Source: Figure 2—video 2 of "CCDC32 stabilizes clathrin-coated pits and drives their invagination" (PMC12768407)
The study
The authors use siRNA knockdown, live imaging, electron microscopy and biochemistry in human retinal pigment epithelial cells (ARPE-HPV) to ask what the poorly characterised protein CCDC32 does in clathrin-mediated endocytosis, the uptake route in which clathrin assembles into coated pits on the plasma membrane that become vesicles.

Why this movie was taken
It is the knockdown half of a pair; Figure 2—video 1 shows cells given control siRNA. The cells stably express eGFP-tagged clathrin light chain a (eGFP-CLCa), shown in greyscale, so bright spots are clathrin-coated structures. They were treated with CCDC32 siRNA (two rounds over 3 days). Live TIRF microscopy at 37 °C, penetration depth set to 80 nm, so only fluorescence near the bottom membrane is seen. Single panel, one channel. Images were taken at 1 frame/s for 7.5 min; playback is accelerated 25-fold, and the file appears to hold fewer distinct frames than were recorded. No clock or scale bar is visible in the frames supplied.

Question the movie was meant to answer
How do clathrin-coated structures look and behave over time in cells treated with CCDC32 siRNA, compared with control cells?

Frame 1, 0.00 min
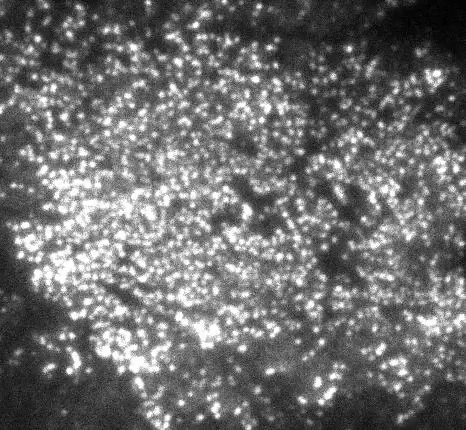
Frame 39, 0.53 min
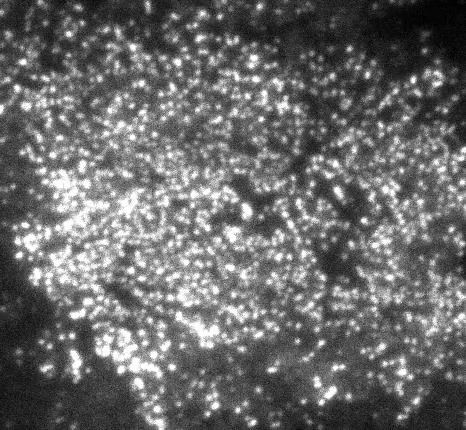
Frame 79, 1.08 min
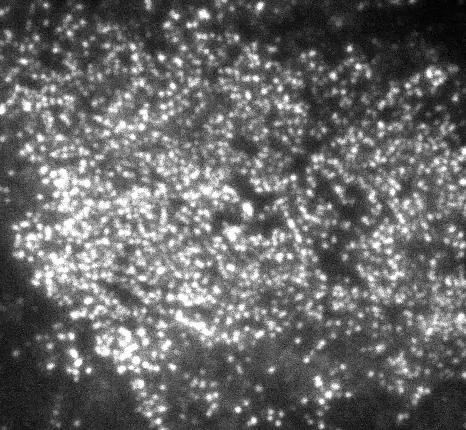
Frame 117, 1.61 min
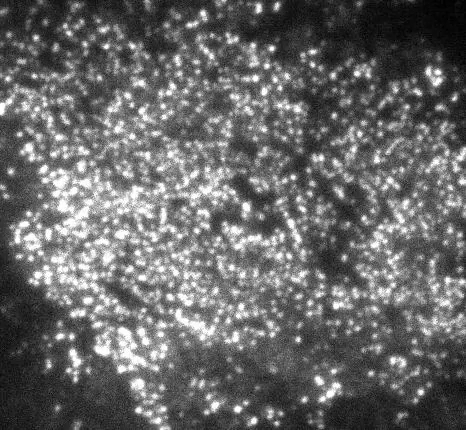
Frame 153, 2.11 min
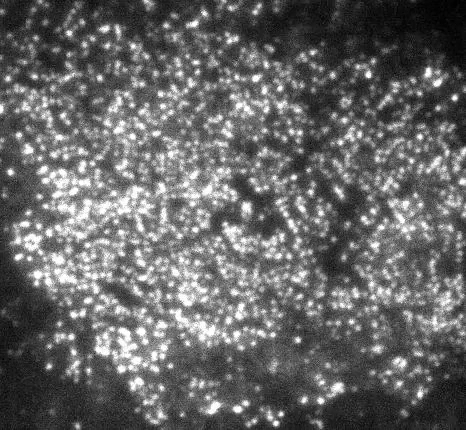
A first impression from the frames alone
Most bright clathrin coats in the knockdown cells persist, and turnover is infrequent rather than abolished. Seen: about nine in ten bright sites keep clathrin in each half minute, and about a third show no detectable break over 7.5 min, while neighbours come and go. By the earlier comparison, about 36% of knockdown sites stay occupied throughout against about 11% in control. Established: productive pits usually finish in tens of seconds to a couple of minutes. Inference: losing CCDC32, which other work links to AP2 assembly, may slow maturation, curvature or release so that coats accumulate. Flat lattices, stalled pits and unbroken replacement at one site would look alike. One field per condition and unequal expression limit the claim.

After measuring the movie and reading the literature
Bright clathrin sites stay filled longer after knockdown
In one filmed field of CCDC32-depleted cells, 103 of 331 bright clathrin sites stayed filled for 7.5 minutes against 37 of 338 in one control field, though the gap is smaller for equally bright sites, many sites flicker, and the source paper already describes bright static structures among a dynamic majority.

Clathrin pits normally form, bud and vanish within a couple of minutes (established). The first reader saw that most bright coats in the knockdown movie persist and concluded that turnover is infrequent.

Two results limit this. First, brighter sites last longer in both movies, and the knockdown field is brighter. Among sites with the same high starting peak, 91 of 283 stayed occupied throughout against 14 of 52 in control, a small gap. Bins by absolute contrast keep a larger one, for example 33 of 144 against 7 of 89, while rarely saturated sites show almost none, 10 of 89 against 27 of 316. Second, there is one field per condition, so knockdown as the cause is untested here.

With that said, the reader's counts reproduce: 103 of 331 knockdown sites and 37 of 338 control sites showed no gap of 5 s or more. The difference appears from three starting times and across all parts of the field. Giving the knockdown the control's bleaching and extra noise left 29-32%; making the control denser, brighter and clipped raised it only to 13-16%.

An occupied site is not always a steady coat. In 59 of 103 continuous knockdown sites clathrin fell below half of its median, which happened in 0 of 60 injected steady spots; 24 of 37 control sites did the same. So this flicker is real signal but not special to knockdown. Turnover cuts both ways: new tracks are more frequent per area (38-42 against 29-33), yet fewer per spot present (about 0.55 against 0.80 per min). About 10% of tracks of 5 s or more exceeded 150 s, yet these made up about half of any snapshot. Starting from a still frame over-samples long-lived coats, which is why persistence looked so general.

The source paper reports this directly: bright static structures dominate the images, dynamic ones are the majority, and static ones are 7.9%. It adds higher overall initiation, fewer and shorter-lived bona fide pits, impaired invagination, more flat coats by EM, and rescue of uptake and CCP%. The best reading is a minority of long-lived coats over a faster-turning majority (about 65%); that the persistent spots are flat is inferred. Loss of AP2 is disfavoured. A similar picture of static coats hiding dynamic ones in the same cell line is in PMC7480105. Brightness-matched fields, and FRAP or paired TIRF and epifluorescence on single persistent sites, would settle what remains.

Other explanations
1. Brightness, saturation or expression differences. For: matched top raw-peak bin 32% vs 27%; rarely saturated sites 10/89 vs 27/316; clipping makes control sites look steadier. Against: bins by absolute contrast still differ (e.g. 33/144 vs 7/89); clipping, bleaching and density simulations reach at most 16%. As main cause about 20%; as a contributor, likely. Being brighter may itself be part of the phenotype, as the paper says.
2. Replacement or partial loss and refilling at fixed sites. For: 59/103 fall below half of median against 0/60 injected steady spots; median 3 tracks start per site. Against: the control does the same (24/37); longest single track per site has median 235 s. As sole cause about 10%.
3. Ordinary cell-to-cell variation or adhesion. Not excluded with one field each; the paper's 11 videos per condition address initiation, CCP% and lifetimes but show no control static share. About 5%.
4. Off-target siRNA effect. One siRNA; full-length CCDC32 improves uptake and CCP% over eGFP, but static coats were not a rescue readout in the figures seen.

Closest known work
PMC12768407 (source; opened): same bright static structures over a dynamic majority; it counts tracks, the first reader counted sites in a snapshot.
PMC7480105 (Chen 2020; opened in passages), nearest independent paper: in the same cell line, TDD overexpression gives large static clathrin in kymographs that obscures a dynamic subpopulation, with more dim transient structures and fewer bona fide pits; SNX9 knockdown gives long-lived static pits. Differs in perturbation and in longer lifetimes of the dynamic pits.
PMC7192580 (DASC; opened in passages): knockdowns scored by initiation, stabilisation, maturation; not CCDC32.
PMC4215538 (FCHO1/2 disruption; search abstract only): planar lattices predominate and endocytosis slows.
PMC2731173 (pits and plaques; search abstract only).
Aguet 2013 and Wan 2024: known only through the source's citations; searches did not return them.
Left as new: only the snapshot-against-track reconciliation and the dips within occupied sites, both minor.

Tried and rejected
Rejected as the whole cause: bleaching and noise, density (overlays reached only 54-61 of 71 per 10,000 px), chance occupancy, clipping, drift or splices, one local region or one start time. Not rejected: a brightness contribution. Fixed camera pattern: long-lag correlation is lost at a 4 px shift; outside the cell it is 0.10 vs 0.68 inside (knockdown) but 0.23 vs 0.41 in the control, so that check is clean only for the knockdown. Whole-movie track lifetimes as sole judge: rejected, since injected static spots are sometimes broken. Steady-site difference (24/331 vs 2/338) as evidence: withdrawn, since clipping raises the control to 12-16 of about 350.

